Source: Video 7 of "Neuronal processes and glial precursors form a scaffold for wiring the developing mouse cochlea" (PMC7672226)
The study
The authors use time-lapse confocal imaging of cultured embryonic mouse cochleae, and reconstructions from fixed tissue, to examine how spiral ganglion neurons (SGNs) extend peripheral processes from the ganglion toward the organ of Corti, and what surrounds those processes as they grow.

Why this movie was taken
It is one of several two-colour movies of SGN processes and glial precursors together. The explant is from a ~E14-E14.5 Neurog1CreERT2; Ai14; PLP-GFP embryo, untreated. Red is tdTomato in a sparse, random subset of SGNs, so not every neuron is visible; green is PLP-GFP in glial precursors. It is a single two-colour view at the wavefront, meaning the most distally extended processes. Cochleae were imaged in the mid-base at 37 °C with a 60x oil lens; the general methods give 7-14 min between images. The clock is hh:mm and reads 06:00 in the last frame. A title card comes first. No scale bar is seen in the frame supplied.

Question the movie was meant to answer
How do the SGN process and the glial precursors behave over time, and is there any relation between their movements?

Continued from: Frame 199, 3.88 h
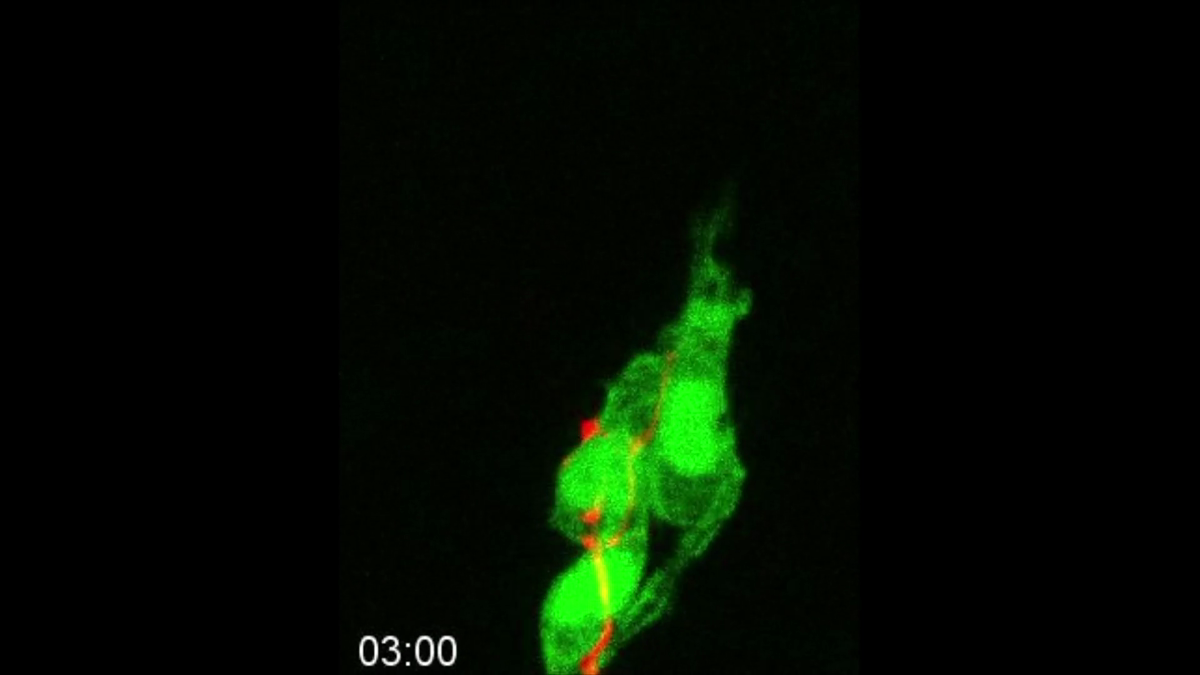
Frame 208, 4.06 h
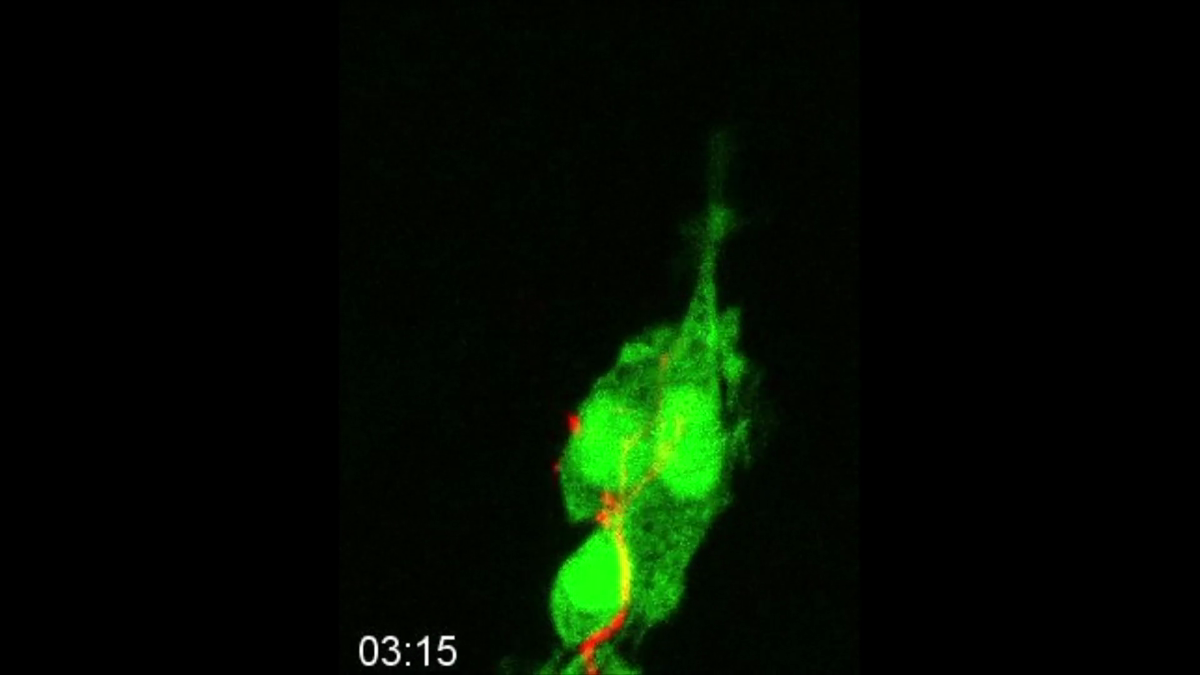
The glial precursors move out of step: the neighbouring cell reaches forward while the first cell's body catches up. The neighbour's leading process extends by about 9 µm, most of a nuclear length, by 03:10, narrowing to a slim stalk, and its tip is faint by 03:15. Its nucleus stops advancing and slips back slightly, so a long reach does not always pull the cell body along at once. The first cell's nucleus gains about a third of its length and now lies almost abreast. Behind them, glial cytoplasm spreads to close the gap, which strengthens the idea of a follower cell over a passive tether.

The SGN branch tip makes no net advance despite the glial reach. By 03:15 a second tdTomato strand runs from the shaft's base over the neighbour's soma, probably a new branch on pre-existing glia, though it may have come into focus. The old swelling extends a fine filopodium at 03:10, loses it and shrinks, and the basal twig shortens into beads, so the sprouting there was not sustained.

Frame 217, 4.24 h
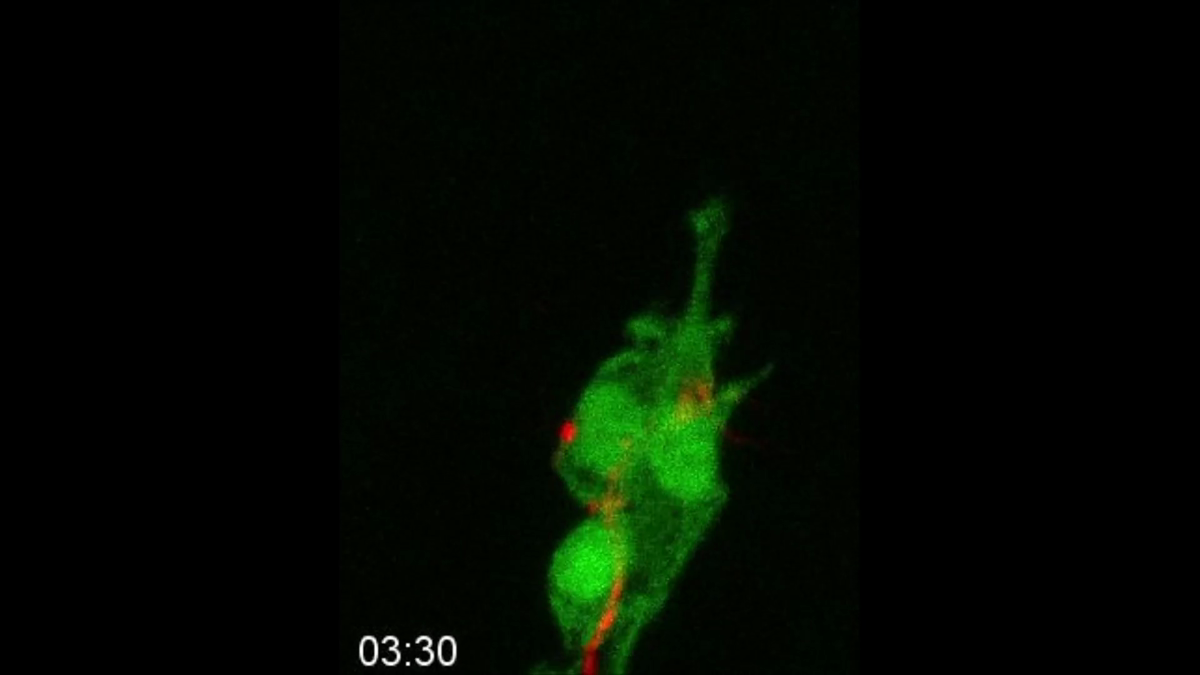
The SGN process now commits more of its cytoplasm to the branch over the neighbouring glial precursor's soma. tdTomato thickens along this branch by 03:25, flares over the distal end of the nucleus, and by 03:30 gathers in a broad patch there. The patch is probably a growth cone spreading on pre-existing glia, which supports a real branch over one merely coming into focus. A fine strand beyond the cell's outer flank at 03:30 may be its filopodium, though the connection is not visible, and the link back to the shaft has also faded, perhaps from focus. Meanwhile, the earlier branch along the base of the glial leading process fades out, so the two branches may be competing.

The neighbour's leading process holds its reach and splays at the tip by 03:25, then falls back by over half a nuclear length, while a fan on its outer flank narrows to a spike. Neither leading glial nucleus makes clear headway. The glial tip thus withdraws as tdTomato accumulates closer behind it, again without matched movement.

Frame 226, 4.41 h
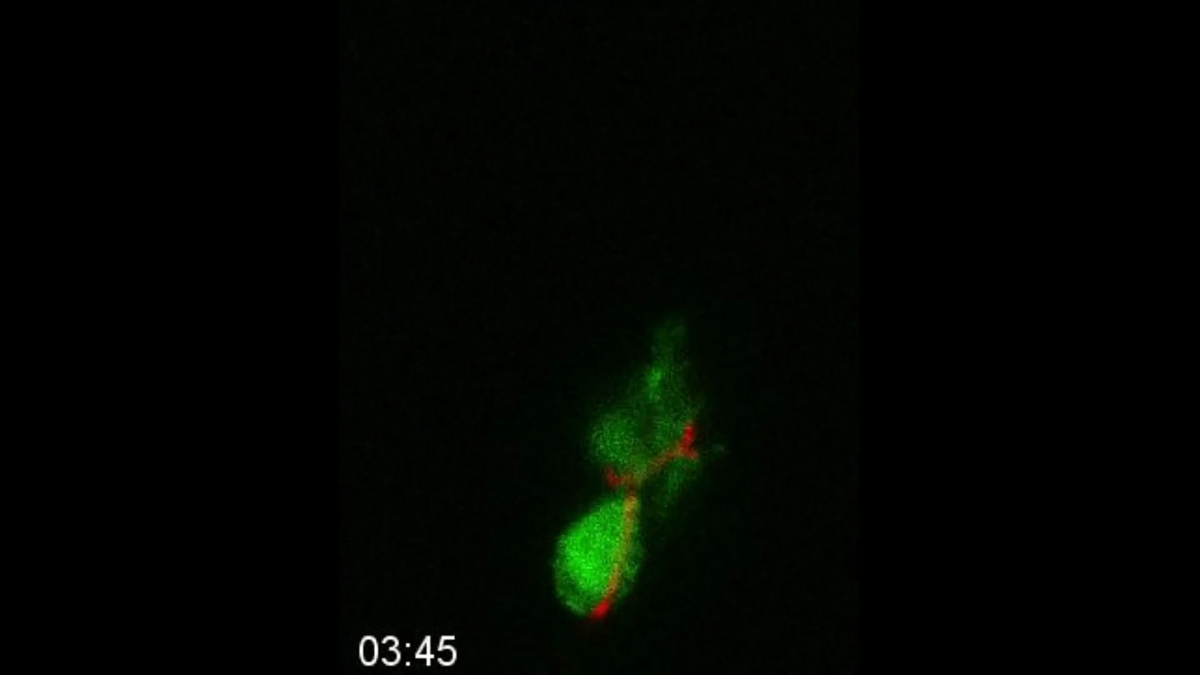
The SGN branch on the neighbouring glial precursor proves to be real and surges forward. By 03:35 one continuous strand runs from the shaft over the glial soma and along the leading process, with a short arm at the base of the outer glial spike. By 03:40 it ends in a broad growth cone, roughly half a nuclear length beyond the earlier tdTomato patch. The growth cone's long filopodia reach off the glia, so it rides pre-existing glia yet also samples glia-free space, probably by actin-driven protrusion. My idea of two competing branches now looks weaker, since the earlier fading may have been focal.

The glial leading process meanwhile collapses by over a nuclear length to a blunt, ruffled edge, bringing the two tips nearly level, and its nucleus slips back slightly. The neurite thus advanced while its glial substrate withdrew.

At 03:45 most GFP dims and the shaft beside the rear nucleus, lost at 03:40, returns. This is probably a focal shift, so the missing distal growth cone cannot be read as retraction.

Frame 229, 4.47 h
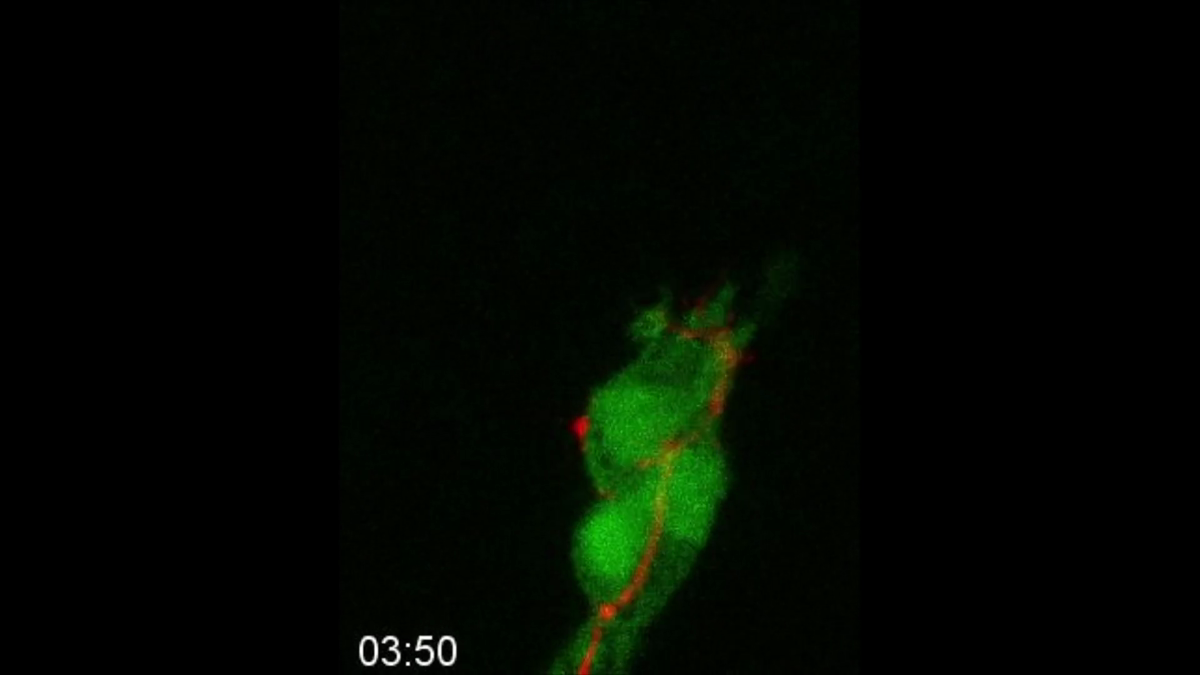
The SGN process still has its distal growth cone, confirming that its loss at 03:45 was a focal shift and not retraction. At 03:50 one tdTomato strand runs between the rear glial somata, along the flank of the leading glial cell and out to its front. It then splays into a T, with one arm crossing the glial front almost at right angles and fine filopodia pointing ahead. The front of the neurite lies within a micrometre or so of its 03:40 reach, so the growth cone is probably spreading and sampling alternative directions, with actin-driven protrusions testing surfaces before microtubules commit to one.

The two leading glial precursors have changed rank. The first cell's soma is now in front, while the neighbour's nucleus, which led before, has slipped back toward the rear soma. The glial front is no longer a single blunt edge. It carries several short lobes and spikes among the neurite's filopodia, and one faint process reaches slightly past them. The two fronts are thus intermingled, with no clear leader.

The tdTomato bead on the opposite flank is the old swelling. It has hardly moved while the first cell's nucleus has come up beside it from behind, so the soma is passing material that marks an earlier branch site.

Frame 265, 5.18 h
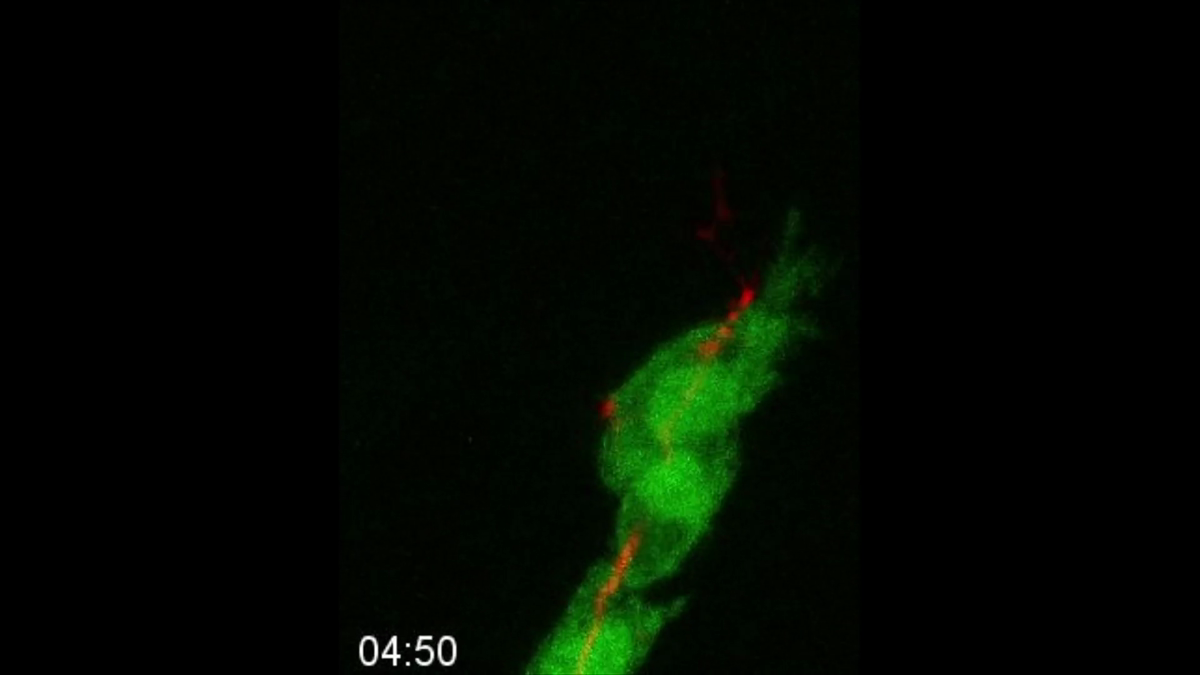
The glial cluster rearranges under the SGN process, which then resolves its T into one direction. The first glial soma slides across beneath the shaft by 04:05 and keeps the lead, while the neighbour's nucleus slips back level with the rear soma by 04:10. The growth cone stays broad and branched until 04:15, when one long filopodium reaches into glia-free space away from the eventual heading. By 04:30 its arms are gone and tdTomato is gathered in a compact bulb facing the slim glial process, which was already there at 03:50. The glia therefore did not need the neurite to set this heading, though they could share a cue.

That slim process surges at 04:25-04:35 to about 16 µm beyond the growth cone, falls back by 04:40, then broadens as cytoplasm fills it. Other glial lobes withdraw, and the rear somata close up.

Branching recurs behind: a strand joins the old bead to the shaft at 04:10, and a fine twig rounds the rear glial soma between 04:05 and 04:35. The main shaft advances modestly, and by 04:50 a branched, filopodium-like extension about 14 µm long passes the glial tip into space without detectable GFP. The gap in the shaft is probably focal.

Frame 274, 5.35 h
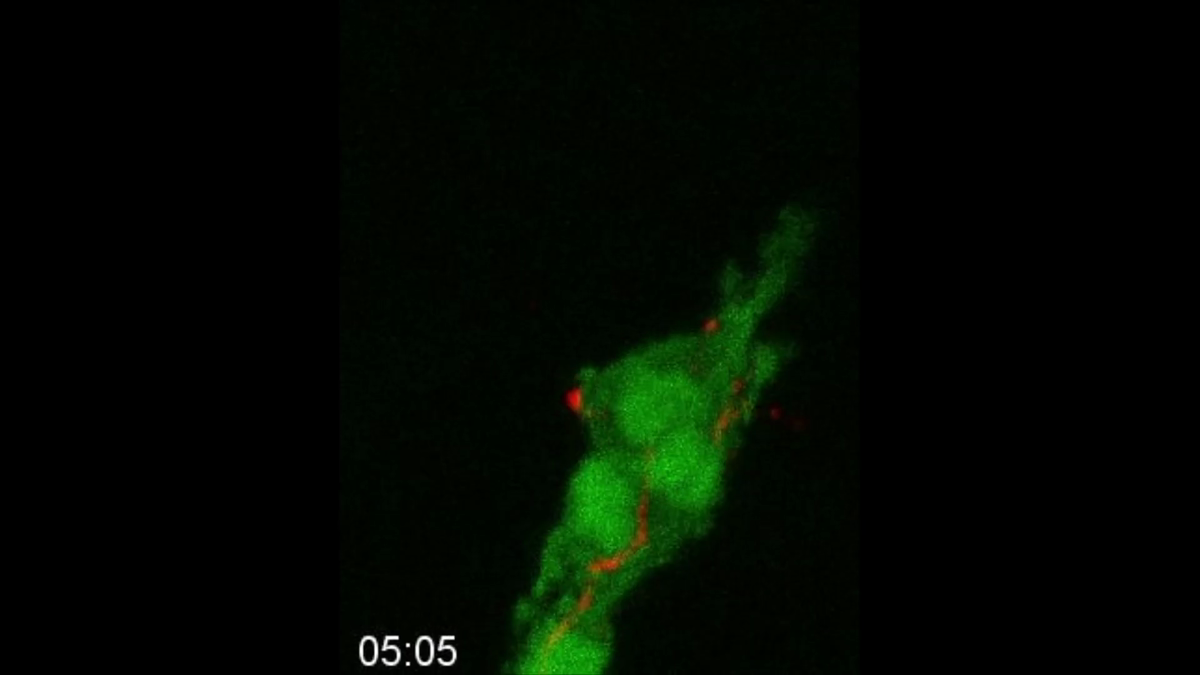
The SGN process gives up its long reach while the glial precursor holds its own. The neurite's extension beyond the glia is mostly lost by 04:55, and its distal strand shortens to a bead at the base of the glial leading process by 05:05, probably partial withdrawal with some defocus. The glial process dips briefly, then regains its reach and again lies ahead, so the single heading I described was not a lasting commitment for the neurite.

From 04:55 tdTomato appears along the second glial cell's outer flank, strengthening by 05:05 with beads just beyond the glia. This may be a new branch or one entering focus; a glial lobe also extends there.

Behind the front, the shaft, nearly straight at 04:50, bends sharply by 05:00 around the rear of the second glial cell. The third glial soma, dim since about 04:45, is clear again by 05:00. It is a resident of the cluster returning to focus, not a new arrival, but it now sits a little farther back, so shuffling of the somata probably bent the flexible axon. The leading soma shifts sideways by about 5 µm and the opposite-flank bead follows part of the way, suggesting some attachment.

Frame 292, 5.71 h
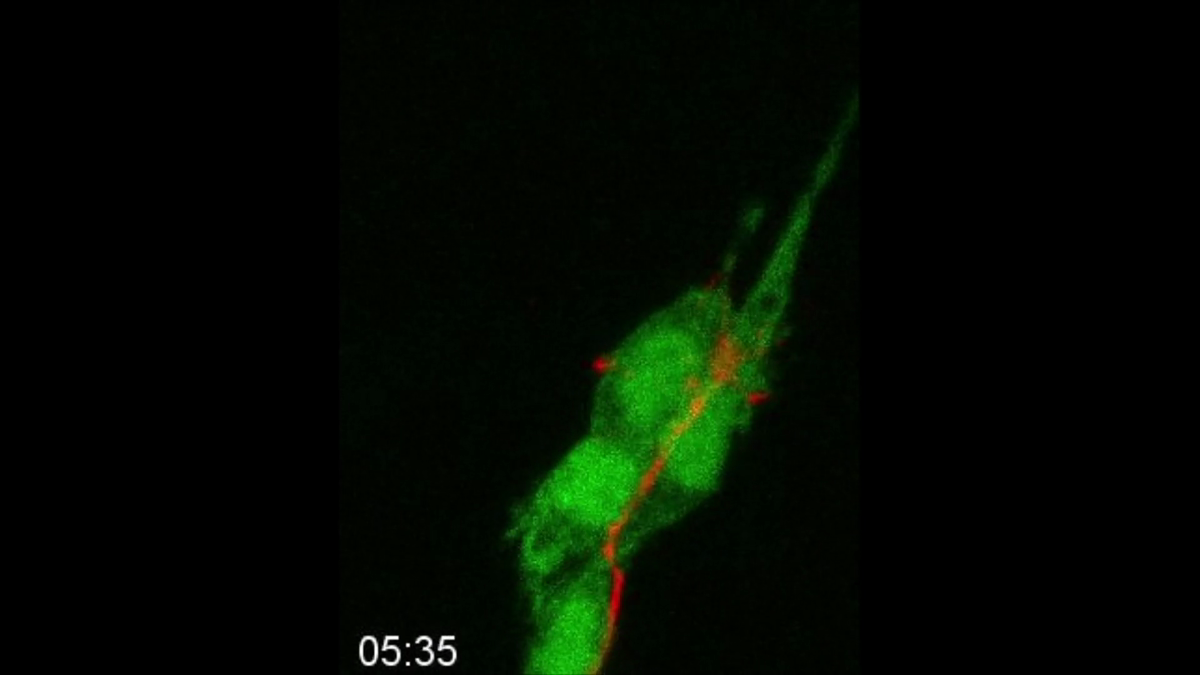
The leading glial precursor launches its longest reach yet while the SGN growth cone searches around its base. The glial process gains about a nuclear length by 05:10, thins to a spike and reaches the edge of view by 05:20. It then stays there, so its full length is unknown, but its visible tip lies about three nuclear lengths ahead of the growth cone. The glial cell therefore extends this far without labelled neurite along its distal process, though an unlabelled axon could still guide it.

At 05:10 the shaft connects to the tdTomato on the second glial cell's outer flank, so that signal was a branch of this neurite. The growth cone splays there, sends an arm along a lateral glial spike by 05:25, then largely withdraws it. By 05:35 tdTomato spreads at the base of the leading process, perhaps re-engaging that route.

The sharp bend in the shaft relaxed by 05:10, so any push from the neighbouring somata was brief; axonal tension probably straightened it. The intervening shaft gaps are probably focal.

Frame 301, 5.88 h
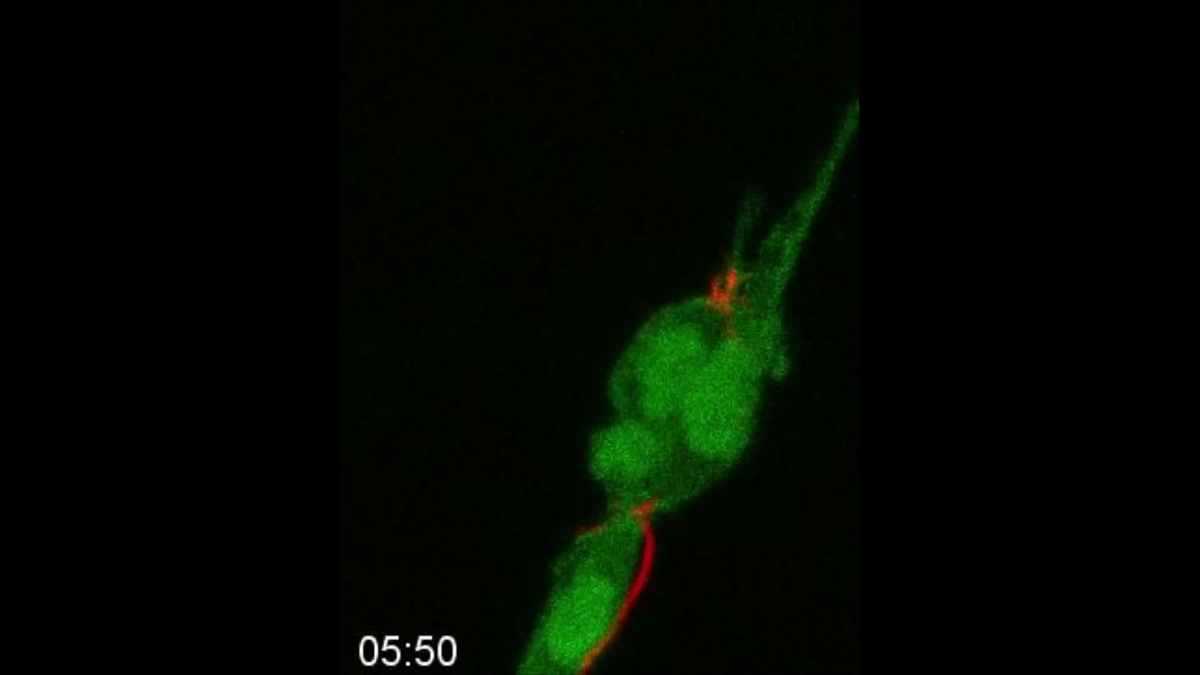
The SGN growth cone advances into the fork at the glial front, while the glial somata draw up behind their leading process. The neurite tip gains over half a nuclear length by 05:40, holds at 05:45 and by 05:50 splays into a compact, branched growth cone between the long glial process and a shorter one that was already there. It thus leaves the base of the long process for the fork, probably sampling both surfaces, and the long process, still reaching the edge of view, remains well ahead.

The glial soma nearest that process advances by roughly a third to a half of its length while the soma alongside stays nearly still, which fits nuclear translocation after protrusion. The third cell draws in its ruffled rear by 05:45 and rounds up, and another soma follows, leaving a narrow neck between them.

At this neck tdTomato appears on the following cell, perhaps a new side branch. The gaps in the shaft over the somata are probably focal, because it returns at 05:45; the opposite-flank bead's loss is ambiguous.

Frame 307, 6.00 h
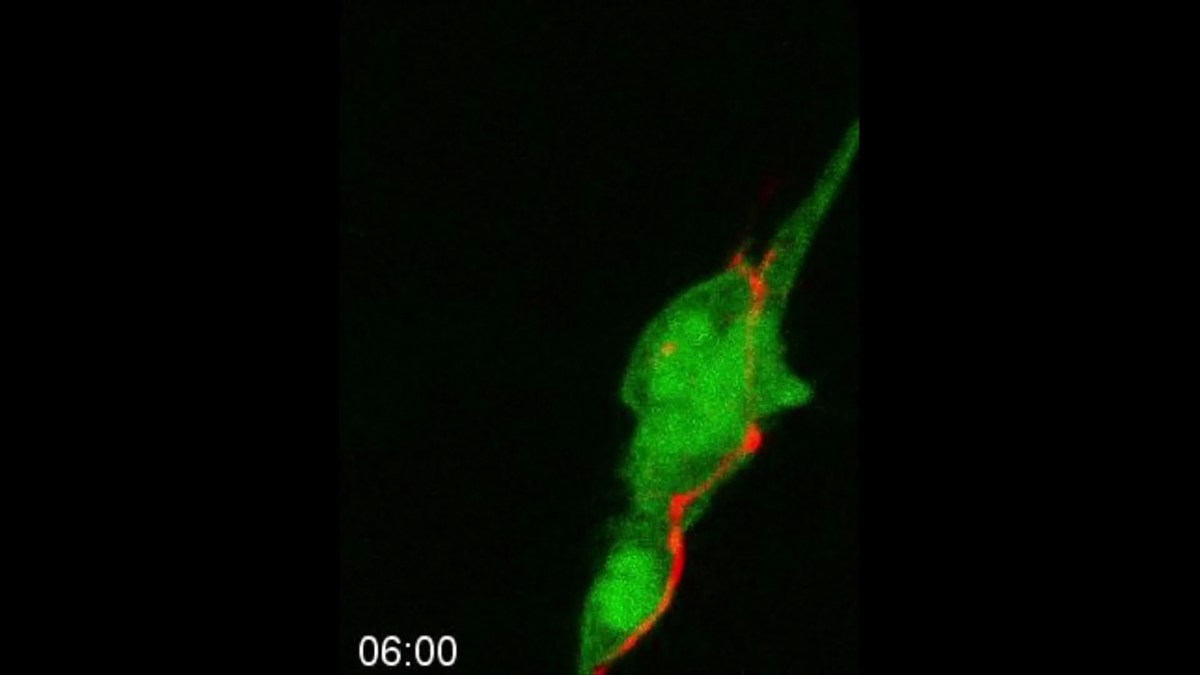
The SGN growth cone stays in the glial fork and splits to test both sides, with the long glial process still ahead at the edge of view. At 05:55 it gathers into a compact bulb; by 06:00 it forms a Y, one arm at the base of the long process. A faint filopodium reaches to where the shorter glial process fades, so the neurite can probe after that glial process withdraws or leaves focus.

The shaft is now continuous, so its gaps were probably focal. It rounds the outer flank of the glial cluster with a knot at the bend, whereas at 05:45 it crossed between the somata; the crowding cells may have displaced it, or the plane may show another stretch. A tdTomato spot lies over the leading nucleus. It could be the opposite-flank bead, but it sits several micrometres from where that bead was last seen, so its identity is uncertain. The neck branch lasts to 05:55, then largely disappears.

The third glial soma merges into the leading cluster and the follower closes up, while a flank lobe sharpens into a spike. Over six hours, neurite and glia stay associated and glia usually lie ahead, but their steps are not matched. This fits glia as a substrate, without proving guidance.

